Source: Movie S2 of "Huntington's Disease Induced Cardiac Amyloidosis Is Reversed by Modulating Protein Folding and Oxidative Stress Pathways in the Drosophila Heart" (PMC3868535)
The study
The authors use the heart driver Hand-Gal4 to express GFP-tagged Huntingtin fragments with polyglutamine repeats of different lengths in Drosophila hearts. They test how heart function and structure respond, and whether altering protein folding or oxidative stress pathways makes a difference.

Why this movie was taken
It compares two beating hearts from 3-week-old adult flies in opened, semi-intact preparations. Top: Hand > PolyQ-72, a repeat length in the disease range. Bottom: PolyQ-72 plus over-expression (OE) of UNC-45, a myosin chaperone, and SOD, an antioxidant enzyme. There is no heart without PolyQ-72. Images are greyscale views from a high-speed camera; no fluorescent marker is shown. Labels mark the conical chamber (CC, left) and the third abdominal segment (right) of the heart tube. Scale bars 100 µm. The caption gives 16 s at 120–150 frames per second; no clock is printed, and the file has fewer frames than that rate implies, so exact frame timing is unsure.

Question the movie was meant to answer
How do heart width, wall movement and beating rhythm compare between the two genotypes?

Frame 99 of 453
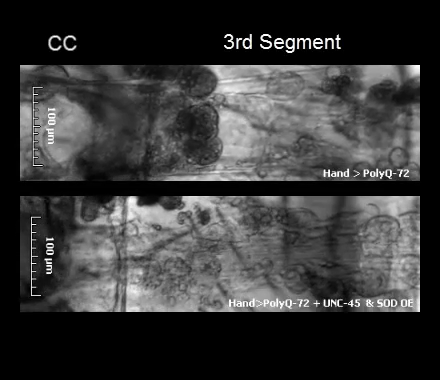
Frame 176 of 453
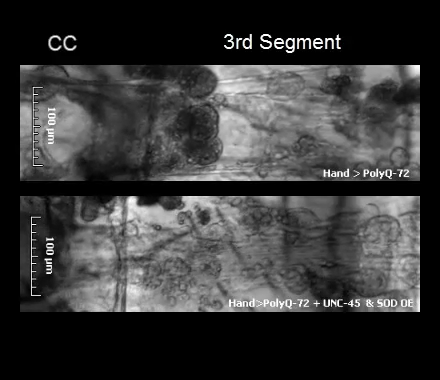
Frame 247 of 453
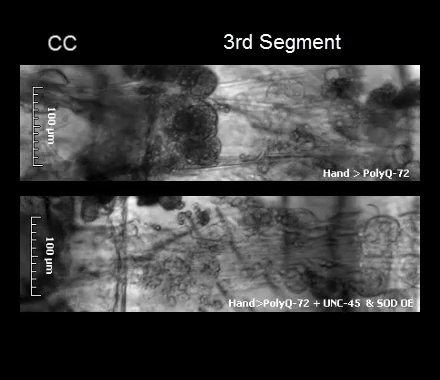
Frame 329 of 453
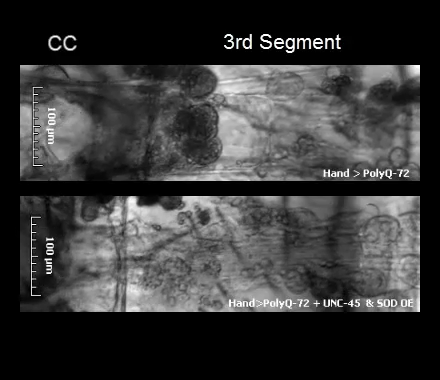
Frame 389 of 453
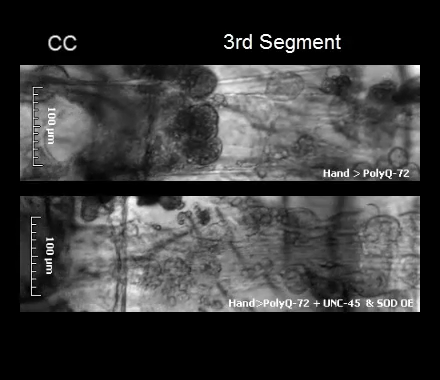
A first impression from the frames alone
Third-segment contraction is full-sized or nearly absent. Frames: both walls draw strongly inward at about 40, 107, 222, 249, 285, 401 and 453, but at other chamber beats the wall moves less than about 1 µm. No clearly graded contractions were seen between these. Inference: myofibrils short of working myosin should pull weakly on every beat, so missing excitation or failed calcium release fits better. That matters because UNC-45 is a myosin chaperone: if the defect is in activation, its benefit may be indirect, or the SOD arm may matter more.

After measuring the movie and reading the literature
Two parts of diseased hearts beat separately
In two of two filmed fly hearts making the 72-glutamine Huntingtin fragment, the third segment contracts on a schedule unrelated to the front chamber's beat, while in the three other filmed hearts (25 repeats, 46 repeats, and 72 repeats with two protective proteins) the two parts stay locked one to one; why is untested.

Limits first. No electrical or calcium record exists here, only two PolyQ-72 hearts were filmed, and the reader's all-or-none claim fails in one of them.

In Movie S2 the observation holds. All seven third-segment contractions have the same size (1.00-1.03) and nothing else exceeds 0.06. Wall regions move 2 to 5 pixels in contractions and under 0.5 pixel (about 0.6 µm) in 16 comparison frames. In the Movie S1 PolyQ-72 heart, however, sizes run from 0.56 to 1.1 and shrink at short intervals.

The reader took the quiet chamber beats as failed responses. The timing argues otherwise. The chamber contracts 29 times at 15.4 ± 0.5 frames. The seven segment contractions fall anywhere in its cycle (R 0.13, p 0.90), and latencies are no tighter than with shuffled intervals. Chamber intervals holding a segment beat are 0.39 frame longer, not significantly (p 0.12). Tight coupling would not give this; a very loose delay would 6% of the time.

The second PolyQ-72 heart agrees: 22 chamber and 27 segment contractions, no phase relation in nine of nine region choices. The phase test detects coupling in PolyQ-25 (34:34) and PolyQ-46 (26:26), and the rescued heart is 24:24. So uncoupling is seen in two of two PolyQ-72 hearts and none of three others. These are showcase hearts, one per other genotype, so a genotype effect is suggested, not shown.

The simplest account is block between chamber and segment, with the segment driven by its own irregular source. Its place is unknown: contraction starts at the front of the segment in seven of seven beats, against a rear pacemaker and mildly in favour of variable drive from the chamber side. Dissection damage is not excluded. In fly ion-channel mutants chamber action potentials match movements, which makes it reasonable to read movement as excitation. The argument against myosin is weak: loss of UNC-45 or myosin itself also gives asystoles, and SOD alone and UNC-45 alone both lower the arrhythmia index (Fig 7F).

The paper reports asystole and non-contractile regions, but none of its nine figures or the text searched compares chamber and segment timing. What remains new is that timing, a fly case of a familiar kind of block. Counting coupled and uncoupled hearts in the existing movies (87 PolyQ-72 hearts, Fig 2), and recording both regions electrically, would settle it.

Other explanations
1) Each CC beat excites the segment but calcium release or contraction fails intermittently (reader's alternative): about 8%. For: equal peaks in S2. Against: latency after the CC varies from 3 to 14 frames, two of seven onsets come only 1.6-1.7 frames before the next CC beat, and graded peaks occur in S1.
2) One source with very variable conduction delay or partial block: about 15%. For: 6% chance of R this low at SD 4 frames; front-first onset in 7 of 7 beats is what drive from the CC side would give. Against: no latency trend, and 27 segment against 22 CC beats in S1.
3) Weak myosin alone: about 3%. Against: 7 of 7 equal contractions in S2. But it fits the low shortening, and loss of UNC-45 or myosin heavy chain itself gives asystoles and arrhythmia (PMC3143160), so the reader's premise that too little myosin should only give weak beats does not hold as an exclusion; a rhythm defect secondary to myosin loss stays open.
4) Dissection or age damage between chambers, unrelated to genotype, is a cause of dissociation that remains possible. 2 of 2 against 0 of 3 hearts, chosen by the authors to show the phenotype, cannot exclude it (all five differ by chance 1 in 10).
5) Normal heartbeat reversal: unlikely, because both regions run at once. In the S2 rescue heart the segment leads the CC by about 1.7 frames and in PolyQ-46 the CC leads by about 2-3; both directions stay 1:1.

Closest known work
Nearest opened: PMC3868535 (source): same hearts, asystole and non-contractile regions. Left as new: the silent intervals in the third segment coincide with continued, independently timed CC beating, in 2 of 2 PolyQ-72 hearts.
PMC3143160 (opened): unc-45 and Mhc knockdown hearts are dilated and arrhythmic with asystoles; same symptom from primary myosin loss; passages read do not mention chamber-to-segment timing. Its movies were not available to me and may show it.
PMC5459509 (opened): sei/hERG and KCNQ mutants; CC action potentials match wall movements 1:1, which supports reading movement as excitation; passages read do not compare regions.
PMC5362267 (opened): dyssynchronous sarcomeres in sandman mutants; finer scale and different. It cites Dulcis & Levine 2005 and Wasserthal 2007 on heartbeat reversal (neither opened).
PMC10562706 and PMC7438009, opened: nothing on chamber coupling in the passages read.
Two independent rhythms after block is textbook in vertebrates (complete heart block; abstracts only).

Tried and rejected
Withdrawn: a posterior source, because onset is front-first within the segment in 7 of 7 beats. Corrected: 16, not 15, flow comparison frames.
Latency-shuffle test: it finds coupling in PolyQ-46 (p below 0.001) but misses it in PolyQ-25 (p 0.80), because there the two regions contract almost together and the order flips around zero; it is therefore an incomplete test, and the phase test, which detects both (R 0.98 and 0.87), carries the claim.
Template tracking saturated on the lower cells (limit 10 px) and failed on refocusing. Fused double contractions (280-291) cannot be resolved at this frame rate. Graded amplitude was found in S1 only. Ten searches (all allowed), many returning clinical papers, found no fly report of CC/segment dissociation: weak evidence of absence.
Not possible here: voltage, calcium, pacing, raw high-speed video, coupling counts across the paper's hearts.

